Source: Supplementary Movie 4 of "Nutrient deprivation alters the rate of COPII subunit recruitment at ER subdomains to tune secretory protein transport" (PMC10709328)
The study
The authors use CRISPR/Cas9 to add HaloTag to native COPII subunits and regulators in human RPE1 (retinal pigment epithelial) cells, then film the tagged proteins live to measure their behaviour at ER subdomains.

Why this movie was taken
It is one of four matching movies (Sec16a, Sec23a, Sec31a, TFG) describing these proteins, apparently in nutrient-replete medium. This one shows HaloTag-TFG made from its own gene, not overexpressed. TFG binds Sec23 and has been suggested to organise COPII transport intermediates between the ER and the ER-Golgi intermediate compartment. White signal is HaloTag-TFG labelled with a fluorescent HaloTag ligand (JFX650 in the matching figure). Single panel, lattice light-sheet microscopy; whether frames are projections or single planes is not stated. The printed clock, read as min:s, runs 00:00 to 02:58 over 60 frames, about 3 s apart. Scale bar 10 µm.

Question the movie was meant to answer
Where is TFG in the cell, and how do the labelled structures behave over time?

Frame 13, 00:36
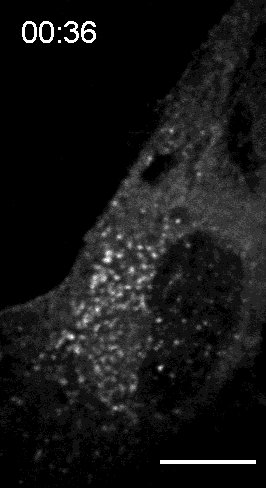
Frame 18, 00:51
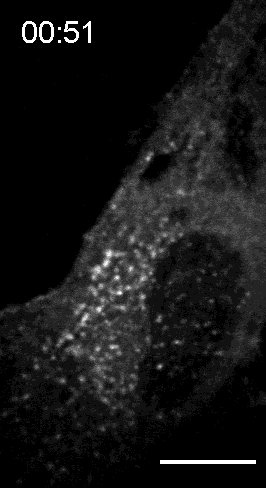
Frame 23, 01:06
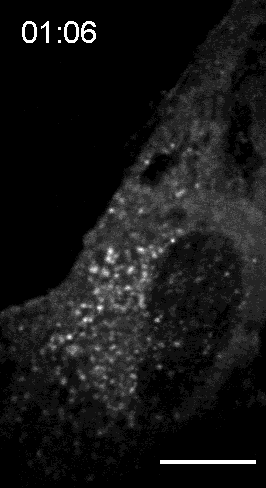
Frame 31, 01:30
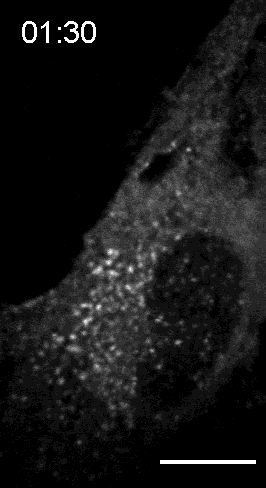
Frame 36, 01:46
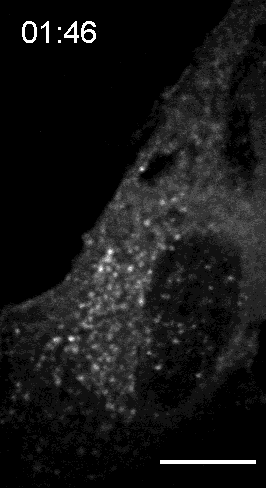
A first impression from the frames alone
A ring of TFG spots holds its place around a TFG-poor centre, and its address may be looped earlier and later too. Seen: from 00:57 to 01:30 separate TFG spots surround a dark centre about 1.5 µm across. The ring stays in one place while nearby chains form and break. Less certain: loop-like arrangements also appear near this address in the first frames and again around 02:07-02:22. Known from the notes: hollow TFG assemblies measured in HeLa cells average about 0.36 µm, so one such assembly is too small. Inference: exit sites may decorate an unlabelled organelle (endolysosome, lipid droplet, ERGIC body) or a persistent ER loop. An address that lasts while its spots change would point to a hidden scaffold. Chance gaps in a dense field are the main rival.

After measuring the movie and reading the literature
A temporary ring of long-lived TFG spots
In one filmed cell a ring of TFG spots about 1.5 micrometres wide stays in place for roughly a minute, but spots sit at the same three rim positions throughout and its dark middle is no darker than some other gaps, so the movie gives no good evidence of a hidden organelle.

No test of the hidden-scaffold idea by a second marker is possible: only TFG is labelled. What the pixels allow speaks weakly against it.

Seen, in one cell: in frames 20-31 separate TFG spots surround a hole at (85,311), 1.46 µm rim to rim and about 0.9 µm dark. The darkest point stays within 2 px in 21 of 22 frames from 20 to 41. A blind search ranks the place first of 76 in frames 20-31 and first of 66 in 32-42. The field does not drift appreciably or repeat frames. The claim of loops round the same hole earlier and later fails: the centre is filled before frame 19 and after about 43, when this place ranks among the brighter local minima.

Why does it hold still? Spots lie at the upper, left and lower rim in 23 of 23 frames from 20 to 42, and at most of those positions for much of the movie. The hole opens when a lower spot shifts outward by about 0.4 µm and the upper spot brightens. So this is not an address outliving its occupants, although spot identity rests on position alone. Long life is common here: 115 of 173 bright tracks last about 72 s or more. The paper's mean is 30.9 s, but it excluded sites present at either end of filming.

Is something excluded from the hole? It is dimmer than flank cytosol (34-37 against 49), which favours a hidden body. But it ranks only third of 47 gaps, then 21st. Isolated spots show almost no deconvolution halo.

Could chance do it? Scattering spots in one window gives an equal ring in 0-7% of fields depending on spacing. Moving whole tracks, which keeps lifetimes, gives p = 0.07 for the best ring and 0.10-0.37 for its duration at this address. Against my reading: the spot model understates the real ring, whose raw runs (7, 5, 5 windows) reach or pass null maxima at two of three thresholds; rings scoring over 35 exceed expectation (3 against 0.26). Placement may therefore be somewhat non-random. A curved ER could do that; this is untested.

Similar rings: a second near (110,265) here, and one in Sec16a, clear in 1 of 3 other movies.

The paper's figures that I opened, Figs 1-3 and Supplementary Figs 2 and 5, mark no ring. The nearest known result is the beaded ring of exit sites round Arabidopsis Golgi, with similar mammalian structures mentioned. I put ordinary long-lived sites at about 70%, a hidden organelle at about 12%.

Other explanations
(1) Hidden round organelle, or ERGIC/Golgi element, decorated by spots (about 12%). For: hole at 34-37 against 49 in flank cytosol, steady position, marginal non-randomness. Against: other gaps as dark; the centre is filled before frame 19 and after 43; no marker. (2) ER loop or polygon carrying the sites (about 15%). For: Supplementary Fig. 2c shows TFG spots beside an ER mesh in fixed cells; sites are spaced more regularly than the loosest model. Against: no ER label here; untested. (3) One giant hollow TFG body (under 1%): rim of separate spots, and reported hollow bodies average 0.363 µm. (4) Deconvolution halo (about 2%): deconvolution was used, but 65 isolated spots show a dip of at most about 2 grey levels. (5) Drift or repeated frames: excluded. A focus change is unlikely, as brightness is flat, but was not tested separately.

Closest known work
Nearest, opened: PMC7322076. Arabidopsis exit sites gather round a Golgi stack as a stable beaded ring, and it states that similar structures were detected in mammalian cells (citing McCaughey 2016) and Drosophila. Same: separate exit-site spots in a ring. Differs: plant cells, with markers showing what fills the ring. Left as new here: only one live TFG example in one RPE1 cell, content unknown. PMC4885023 (McCaughey 2016, opened): TFG clusters exit-site elements, RPE-1 included; no micrometre ring in the passages read. PMC12009431 (opened): hollow TFG bodies 0.34-0.36 µm, four times smaller. PMC7704110 (abstract only): TANGO1 ring round one exit site. PMC6517409 (abstract only): subdomains within one exit site. Searches for exit sites round lysosomes or droplets found none.

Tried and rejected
Drift, repeats and brightness: not the cause. Deconvolution halo: too small. Exclusion from the hole, tested by ranking gaps: not special. Scattered-spot null: marginal to rare, uncorrected for picking by eye; a check stopped on an error and was rerun. Whole-track null: p 0.07 for best score, 0.10-0.37 for duration at the address, but it tends to understate the real ring. Positive control: the detector also finds the second visible ring near (110,265). Not possible here: any organelle marker.

